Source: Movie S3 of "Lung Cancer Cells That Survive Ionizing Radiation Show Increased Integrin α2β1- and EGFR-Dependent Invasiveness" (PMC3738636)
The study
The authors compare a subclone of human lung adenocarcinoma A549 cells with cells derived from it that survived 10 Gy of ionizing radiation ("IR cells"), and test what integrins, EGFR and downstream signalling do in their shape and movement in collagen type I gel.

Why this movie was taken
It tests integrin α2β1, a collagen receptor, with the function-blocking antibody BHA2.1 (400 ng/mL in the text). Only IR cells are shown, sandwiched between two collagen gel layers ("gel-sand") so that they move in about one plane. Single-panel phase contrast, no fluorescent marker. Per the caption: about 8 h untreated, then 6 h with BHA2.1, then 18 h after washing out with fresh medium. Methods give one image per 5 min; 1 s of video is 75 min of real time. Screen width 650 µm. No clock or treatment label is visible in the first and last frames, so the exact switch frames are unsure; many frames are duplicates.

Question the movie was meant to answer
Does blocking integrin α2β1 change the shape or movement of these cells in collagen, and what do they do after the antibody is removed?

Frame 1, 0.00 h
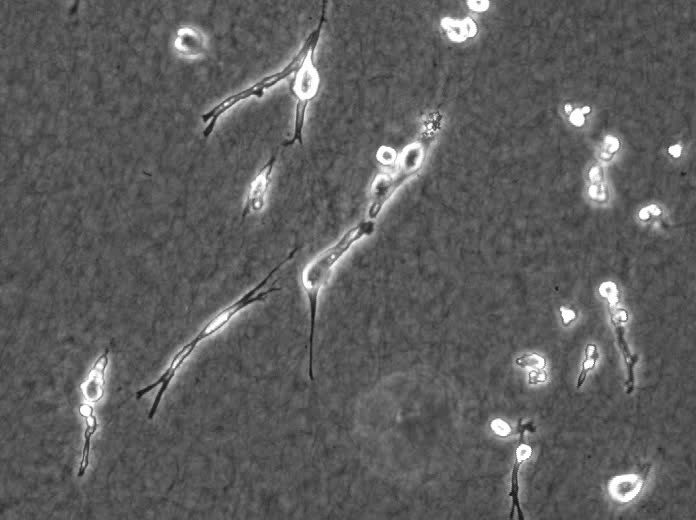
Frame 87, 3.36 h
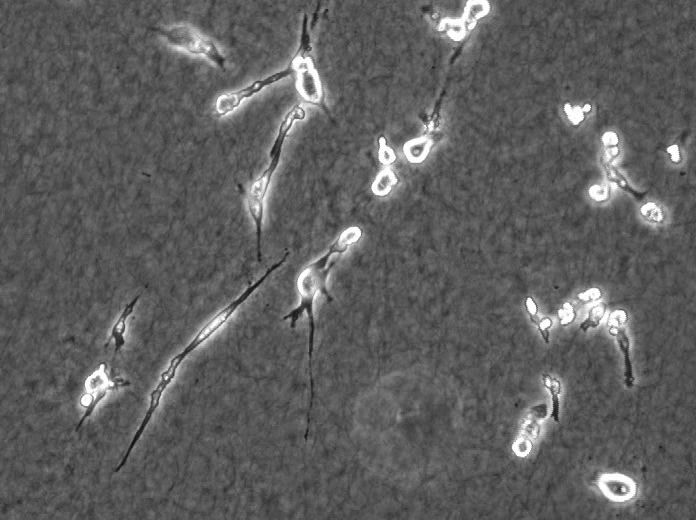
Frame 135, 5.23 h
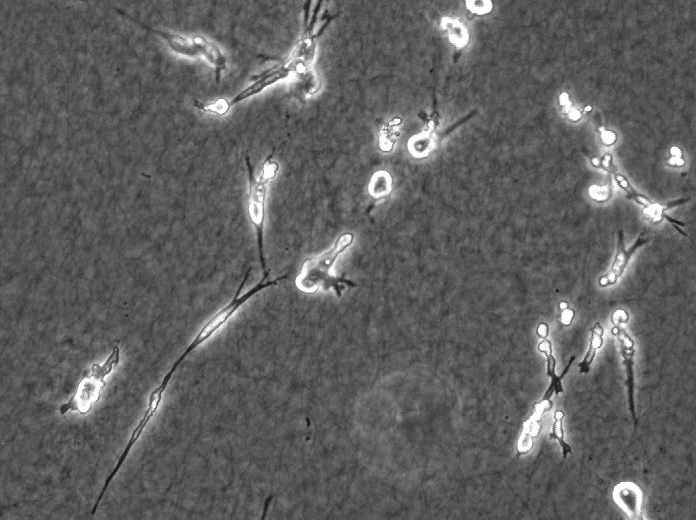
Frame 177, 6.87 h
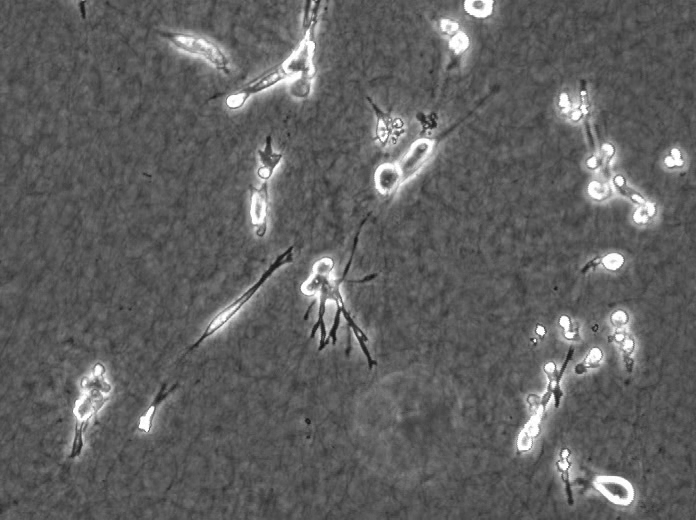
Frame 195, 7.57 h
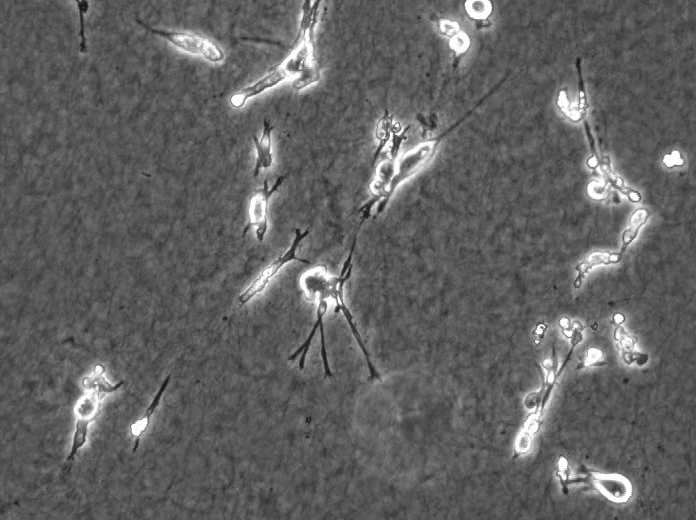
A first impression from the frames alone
The first strong migrant after washout reuses the corridor of the original long spindle. Seen: the untreated spindle lies along one diagonal and extends to about 260 µm before breaking and recoiling. After washout, the small neighbour of the central cell extends and travels along almost the same diagonal (about 15 to 20 h). After compacting, a body further down the line sends another arm along the same axis (about 25 to 26.5 h), close to where the old spindle tip had been. Other directions were open. Inference: the early spindle may have aligned collagen into a lasting guide, which could explain why this cell recovered first. Alternatively, the compacted cell is what was left of that spindle and keeps its own polarity, or a gel fibre was there from the start.

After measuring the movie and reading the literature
Cancer cell re-extends beside its old line
After an antibody that made lung cancer cells ball up in collagen was washed away, one of the first cells to stretch out again was the very cell that had lain along that diagonal before; it started back close to its old line and then veered off, and the movie cannot tell what guided it.

The first reader saw a cell take an old road after the antibody was washed out. What is certain is simpler: the cell is the road's former owner, it is one cell in one movie, and what guides it cannot be tested here.

Before treatment a spindle reaches 263 µm along one diagonal. Its lower arm thins and parts; the main body recoils toward its upper-right tip, leaving a live fragment at lower left. Under BHA2.1 that body rounds beside the central cell, and it is this body that extends to the lower left within 0.3 h of washout. The arm at 25-26 h, read as a second body, is the same cell. It is the first of 17-19 objects to recover at three of four thresholds and second at the other.

The path starts close and then parts. After correcting stage shifts, the new axis is mostly 52-56° against 52.5°, and the offset is 3-11 µm over the first 100 µm, then 18-20 µm, with the late arm about 26 µm aside. The former rear became the front.

Is it general? With a narrow exclusion round the rounded bodies, other cells' new processes overlapped previously held ground more than processes swapped between cells (7 of 8 objects at 18 h, p=0.001). A wider exclusion removes this early effect (1 of 5 objects one hour before, p=0.91; too few at 18 h). Later windows keep a raised mean (10 of 13 objects at 23.5 h, p=0.001), but against long-occupied ground only 6 of 13 exceed their own null. Untreated siAG cells show it in 2 of 5 windows; knockdown cells hardly move. The idea that old tracks speed recovery is not stable across thresholds.

What could hold such a memory? Texture beside the old line is unusually aligned while the cell is rounded (96th-99th percentile), and a striated band is visible. But it was nearly as aligned at the first frames, with the spindle already there. No frame predates occupation, so made and found guides cannot be separated, nor can the cell's own retained axis.

The paper reports reversible rounding and restored invasion, not paths (Figs 1, 3 and 6 opened). Footprint memory on printed lines is published, as are self-made collagen guidance and lasting collagen bundles. What remains is a single suggestive case in 3D after an integrin block.

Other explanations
1) Retained axis, shape or residual adhesions of the same cell (about 0.3). For: same cell, resumes within 0.3 h. Against: its active tip pointed upper-right before the block and it leads lower-left after, so front is reversed; it became nearly round (aspect 1.3) and made short processes in other directions during the block.
2) Gel anisotropy present from the start (about 0.2). For: texture aligned at frame 1 and weakly across the field; processes share an axis (59-78°), and 180° overlap is often near observed (0.60 vs 0.73; 0.52 vs 0.57; 0.31 vs 0.30). Against: 90° overlap is lower and the swap null, which keeps directions, is exceeded late.
3) Open side: central cell and upper neighbour lie on the other sides (about 0.15). Does not explain the exact angle; not tested.
4) Attraction by the lower-left fragment (under 0.05): path passes to one side.
5) Old track causes early recovery: not supported. Spearman -0.34, -0.50, -0.28, -0.65 at four thresholds (p=0.16, 0.03, 0.24, 0.005); without focal cell p=0.25, 0.053, 0.40, 0.015, and vigorous cells both occupy more and recover sooner.
6) Stage shift: rejected for the focal path by registration. Halo or body wobble near old outlines: may explain the early field-wide effect.

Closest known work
Nearest: PMC8257581 (opened in passages): MDCK cells on fibronectin lines leave long-lived footprints and polarise toward ground already visited. Same: return into own path. Differs: 1D/2D patterns, no drug reset, no collagen gel.
PMC8956187 (opened): single HT-1080 cells align collagen and so guide themselves. Differs: forward persistence, not return.
PMC5635002 (opened): cell-made collagen bundles outlast cytochalasin release. Differs: no later migration along them.
PMC8115695 (opened): organoid branches build a lasting collagen cage that directs outgrowth. Differs: multicellular.
PMC10431708 (abstract only): fibroblast membrane tracks steer cancer cells.
Left as new: one carcinoma cell re-extending near its own line in 3D collagen after an α2β1 block, cause unknown.

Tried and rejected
Against or null: early field-wide reoccupation fails with a 14 px exclusion (1/5, p=0.91); rotation test at window 403 null (p=0.26); siAG significant in only 2 of 5 swap windows, and 0.27 vs 0.19, p=0.125 in one rotation window; latency correlation unstable across thresholds and not tied to protrusion during the block (rho -0.28, p=0.25); no clear rise of texture alignment; local gel displacement of 1-5 px mostly follows the medium-change shift, so no clear recoil; path veers beyond a cell width. Windows overlap and come from single movies, so p values are descriptive.

